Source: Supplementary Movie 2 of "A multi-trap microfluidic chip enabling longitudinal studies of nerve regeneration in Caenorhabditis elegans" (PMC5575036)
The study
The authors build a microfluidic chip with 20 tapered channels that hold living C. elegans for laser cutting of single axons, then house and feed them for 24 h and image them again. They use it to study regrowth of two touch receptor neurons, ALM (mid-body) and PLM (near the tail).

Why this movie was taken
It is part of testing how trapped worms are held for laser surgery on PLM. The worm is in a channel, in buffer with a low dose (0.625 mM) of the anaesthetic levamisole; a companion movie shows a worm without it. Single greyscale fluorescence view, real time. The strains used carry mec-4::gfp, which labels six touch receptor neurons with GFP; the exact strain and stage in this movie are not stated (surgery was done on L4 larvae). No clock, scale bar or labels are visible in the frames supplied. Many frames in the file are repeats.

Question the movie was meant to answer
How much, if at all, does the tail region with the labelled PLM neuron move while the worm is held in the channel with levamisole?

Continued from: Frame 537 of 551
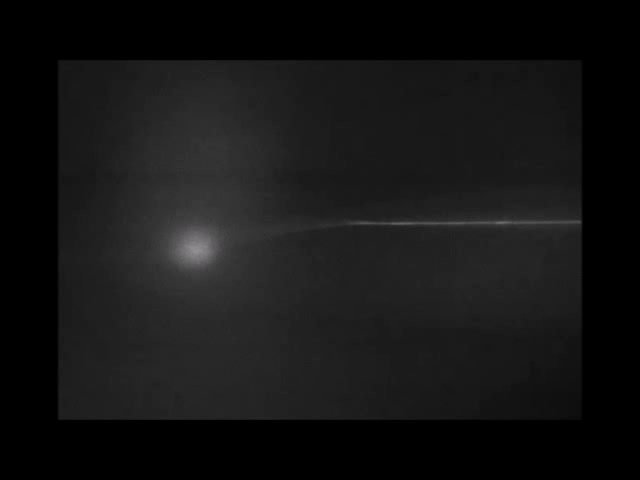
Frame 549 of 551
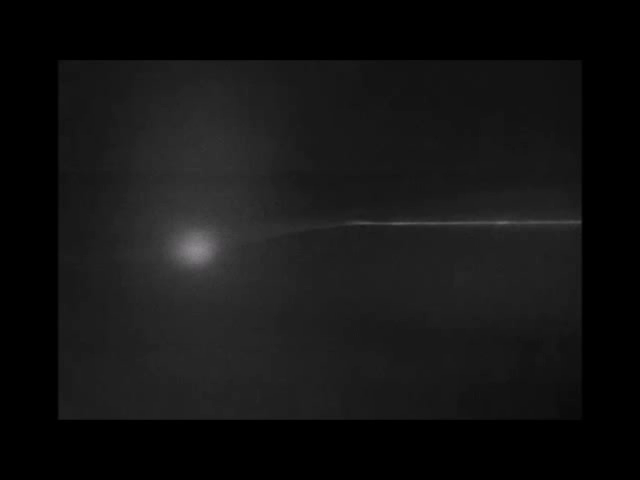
The tail did not visibly move over these last frames, and the PLM neuron ends the movie with no sign of pull or bend from the body-wall muscles. The cell body keeps its place and blur, the axon enters focus at the same point, and the bright spot farther toward the head stays at the same distance from the soma. The slight softening of the bright spots noted last time does not progress, which favours compression over a change in the axon or its depth.

For the movie's question, the labelled neuron shows no movement above flicker within either fluorescence stretch. Between them, soma and axon shift together very slightly headward, by about a fortieth of the soma's blurred width, which could be a tiny slip of the worm or of the stage. In transmitted light, a group of gut granules made its small tailward step without visibly carrying the cuticle with it. Steady levamisole-driven muscle tone plus the hold on the wider body probably explains this stillness. The unbroken axon therefore offers a steady laser target, though rare contractions and the drug's separate contribution remain untested here.

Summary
A PLM touch neuron, filled with GFP from the mec-4 promoter, is attached to the epidermis (PMC6952388) and moves with the tail's body wall. Levamisole activates acetylcholine receptors on body-wall muscle and drives contraction and spastic paralysis (PMC5931475), so a dosed worm stiffens. In frames 91–213 the soma and unbroken axon show no bending or shortening. Transmitted light mixes in by 261 and dominates from 265 to 421, showing a body that nearly fills the channel farther forward and a tapering tail with buffer on both sides. The cuticle does not visibly bend there; one group of hind gut granules takes a small tailward step before 331. The neuron reappears intact at 427 and stays so to 549.

Across the two fluorescence stretches, soma and axon together sit slightly farther headward in the second, by about a fortieth of the blurred soma's width. Neither stretch shows a drift within itself, so the shift came around the transmitted-light interval. Times are frame numbers only, because real duration is uncertain.

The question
PLM moves very little. Frames 91, 213, 453 and 549 show no bend, no clear change in the spacing between soma and axon spots, and no lasting focus change. Within each fluorescence stretch the soma wanders by no more than about a twenty-fifth of its blurred width, and much of that is image flicker. The slight shared headward shift could come from the worm sliding or the stage drifting. Frame 357 shows that the narrow tail had room to bend, and transmitted-light frames 265–421 show no bending.

The companion movie without levamisole shows what failure to hold looks like: that worm swings its PLM soma sideways by nearly two soma widths, about half the channel's width, and returns, bending the axon, and its tail swings again in transmitted light. Channel confinement alone did not still that tail, which supports levamisole as the main cause here, though this compares one worm with one worm. The movie clearly answers how much the tail moves in the images shown. It only partly answers the wider question of holding: a new image arrives only about every ten frames, so rare or brief movements could be missed, and at a usual playback rate of 25–30 frames per second the imaged part would last under 20 seconds, less than one defecation cycle of about 50 seconds (PMC9374441).

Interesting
First, brighter spots along the axon keep their spacing from the soma from 91 to 549. They could be local swellings filled with GFP, or places where the axon lies closer to focus. I am confident that they are stable, but not of their cause. Focus stacks with a membrane or mitochondrial marker would test this.

Second, a group of hind gut granules stepped tailward before 331, by about a third of a granule's width, without the cuticle moving, then stayed there; the very hindmost granules did not follow. The intestine may settle, or hindgut muscles may hold tension, independently of the body wall. I am fairly confident of the displacement but not of its cause; tracking granules in the original recording, with calcium imaging of the enteric muscles, would help.

Third, a very faint streak extends tailward from the soma along the middle of the tail. It keeps the same place in both fluorescence stretches, so it is unlikely to be a compression artefact. It could be PLM's short posterior process, known from other work (PMC10470942), seen out of focus, or weak light from the tail tissue itself. Confidence is low. Refocusing at soma depth would test it and might also reveal the opposite-side PLM, which is not distinguishable here.

